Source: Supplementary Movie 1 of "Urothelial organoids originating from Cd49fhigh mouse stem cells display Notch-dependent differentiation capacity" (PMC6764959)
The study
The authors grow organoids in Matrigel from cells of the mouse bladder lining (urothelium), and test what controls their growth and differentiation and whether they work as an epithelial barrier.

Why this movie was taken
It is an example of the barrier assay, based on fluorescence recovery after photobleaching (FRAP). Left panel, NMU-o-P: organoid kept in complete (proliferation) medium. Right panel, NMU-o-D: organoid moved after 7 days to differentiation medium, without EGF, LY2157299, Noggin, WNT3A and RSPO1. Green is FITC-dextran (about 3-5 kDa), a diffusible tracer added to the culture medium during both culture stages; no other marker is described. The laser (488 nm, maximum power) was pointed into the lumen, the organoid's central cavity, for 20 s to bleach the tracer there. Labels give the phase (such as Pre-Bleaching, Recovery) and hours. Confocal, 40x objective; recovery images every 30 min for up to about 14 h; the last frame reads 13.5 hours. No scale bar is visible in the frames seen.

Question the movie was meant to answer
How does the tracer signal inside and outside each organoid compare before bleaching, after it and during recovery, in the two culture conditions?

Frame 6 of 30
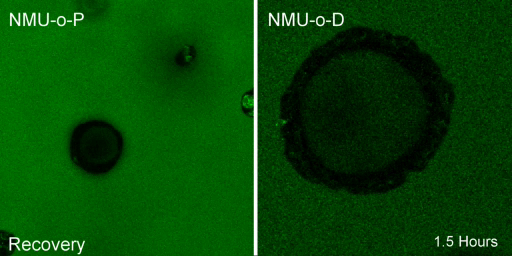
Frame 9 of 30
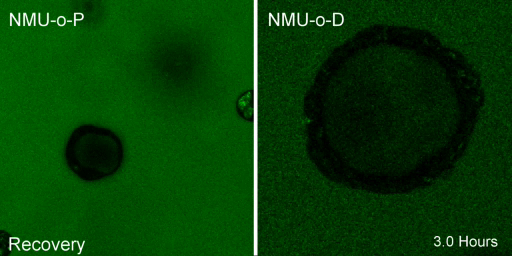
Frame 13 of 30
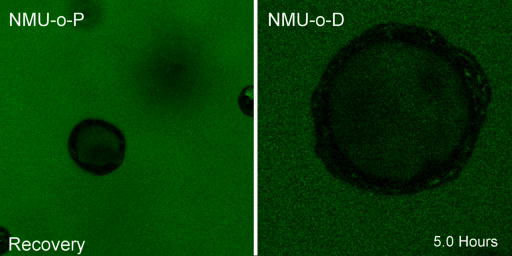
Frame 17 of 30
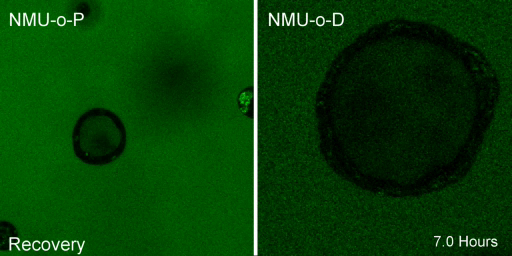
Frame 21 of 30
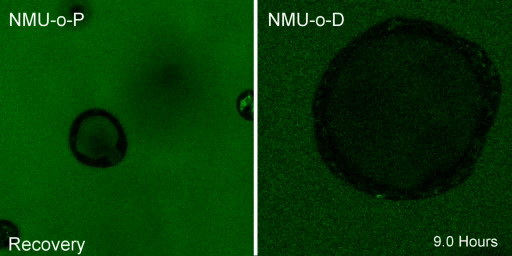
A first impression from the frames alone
The differentiated organoid inflates while its wall thins, and the added fluid seems to exclude dextran. Frames show the organoid widening by nearly a fifth from 1.5 h to 13.5 h, the lumen widening by about 40% and the wall thinning by over a third, while the lumen darkens. If it is roughly spherical and the section is comparable, lumen volume nearly triples with little change in wall volume, so existing cells are probably stretching rather than adding tissue. Urothelium is known as a stretchable lining rather than a strongly secretory one. Inference: net ion-driven fluid entry through a wall that passes water and salt but holds back 3-5 kDa dextran. That would be stronger barrier evidence than missing FRAP recovery, because incoming fluid should have carried dextran through a leaky wall. A section drifting toward the equator could mimic part of this, and a response to the maximum-power laser pulse is possible.

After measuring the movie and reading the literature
Bladder organoid inflates, wall thins, tracer gets diluted
In one filmed hollow ball of differentiated mouse bladder-lining cells, the cavity widened by almost half in about 12 hours while its wall thinned by close to half and the fluorescent tracer inside faded, which fits swelling by fluid that carried less tracer than the surroundings, although the cause of the swelling was not tested.

One differentiated organoid, one optical plane: this is 1 of 1, and no z-stack, unbleached control, inhibitor or bleaching control exists. What is seen is a widening ring. What is inferred is fluid entry; what drives it is untested.

The widening is real in the image. From 1.5 to 13 h the outer radius grew 19%, the lumen radius 44%, and the wall thinned 44%, by an edge fit that recovers known radii in synthetic images; a mask method on the same frames agrees. A cruder method gave less thinning (31% to frame 27) and failed in the last frame. The organoid first shrank about 3% after bleaching, so starting at frame 6 flatters the growth a little.

Could the section simply have drifted to the equator? A fixed spherical shell shows the same ring area in every section. Here ring area fell about a quarter. Over frames 6-29 a stretched wall of constant volume fits thickness about twice as well as drift alone (RMS 0.90 against 1.68 px), and drift leaves a one-way error. Yet wall volume is not strictly constant: 14-15% higher just after bleaching, then 0.88-1.02 of the frame-6 value. A combined model could not separate some drift from inflation. I read this as real inflation, lumen volume up roughly threefold if near-spherical, probability about 0.7.

Does the fluid exclude dextran? Only in part. Inflow at the medium's level would have taken the lumen/medium ratio above 0.8; it ended at 0.11-0.31. But up to 7 h the added fluid appears to carry about 0.3 of the outside level, and later tracer content falls more than dilution allows on one black-level choice, so bleaching, haze or display scaling contribute. The lumen was also twice as bright as medium before bleaching. The laser as trigger is open: the bleached proliferative organoid grew about 10%, but is a different state.

The paper reports bigger, thinner-walled organoids after a week of differentiation (Fig. 2d; Supp. Fig. 3b) and shows this organoid enlarged in Fig. 3b without comment. It plots only the lumen/Matrigel ratio, uncorrected for volume. In this organoid that ratio drifted down while estimated tracer content rose 1.5-fold, so a flat ratio need not mean no entry.

Fluid-driven lumen swelling is well known: pancreatic cancer organoids, with 3 kDa dextran entering, and MDCK cysts. Cultured urothelium passes a little water and holds back dextran. In nine searches I found no live account in urothelial organoids. It is a new case of a known kind, resting on one organoid.

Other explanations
1. Section drift alone: about 0.1; some drift on top of inflation: likely. FOR: about 30 px lateral motion in frames 6-12, medium dimming 75 to 50 in frames 3-9. AGAINST: poorer, trended fit; most growth comes after position steadied.
2. Flattening at constant lumen volume: about 0.08. FOR: no z-stack. AGAINST: lumen height would have to halve, and tracer would not be diluted (inference).
3. Cell growth: about 0.03. AGAINST: wall volume does not rise in the main fit, though the crude method gave +8%; cell-cycle markers fall in D organoids.
4. Laser or imaging stress as trigger (compatible with inflation): about 0.25. FOR: the organoid was bleached, shrank slightly, then grew. AGAINST, weakly: the bleached P organoid grew only about 10% (1 of 1; different tissue state); unfilmed D organoids also enlarge over days.
5. Scan bleaching, haze loss or display scaling as a substantial share of the darkening: about 0.4. FOR: content falls after 7 h (wall level subtracted). AGAINST: content rose from 1.5 to 7 h under the same schedule.
6. Medium evaporation: unlikely; it should shrink the lumen (inference).

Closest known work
Nearest for the organoid: PMC6764959 (source; opened): same size and wall change as a day-scale population endpoint; no live volume or dilution analysis.
Nearest for the process: PMC11269295 (opened): pancreatic cancer organoid lumens swell by fluid intake, measured live; ouabain blocks new lumens; 3 kDa dextran enters concomitantly with fluid. Differs: other tissue, and dextran came in.
PMC10997591 (opened): MDCK cysts inflate nearly 3x in volume through ion flux and osmotic water; 4 kDa dextran used for integrity tests. Differs: electrically driven kidney cysts over 2 h.
PMC3454431 (opened): differentiated human urothelium in culture has sodium channels, Na/K-ATPase, aquaporins, low finite water and urea flux, low dextran permeability. Differs: flat sheets, no swelling.
PMC13409814 (opened): says CFTR is expressed in urothelium; no lumen-fluid measurement.
PMC10594814 (opened): mouse bladder organoids; no match for lumen, cystic, diameter or swell.
PMC12807866, PMC12238380 (summaries only): lumen pressure and permeability in other organoids.
Left as new: the hour-scale live course in 1 urothelial organoid, and the point that a ratio readout mixes dilution with tracer entry.

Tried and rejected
Crude half-level edges per sector: failed at frame 30, weaker change; replaced by erf fit checked on synthetic discs. Automatic P mask lost the outline in about frames 16-25; hull radius used. Log-log dilution slope ran from -0.63 to -1.46 with the assumed black level, so exact dilution is not claimed. Joint drift-plus-inflation model was ill-conditioned. Earlier wording that wall volume stays within 6% to frame 29 was too strong and is withdrawn: the range is 0.88-1.02 of frame 6, and higher before. Microns and flux per area are not claimed: pixel size is unknown, and the 1000 micron bar in the Fig. 3b legend is implausible beside the 100-300 micron diameters of Fig. 2d.

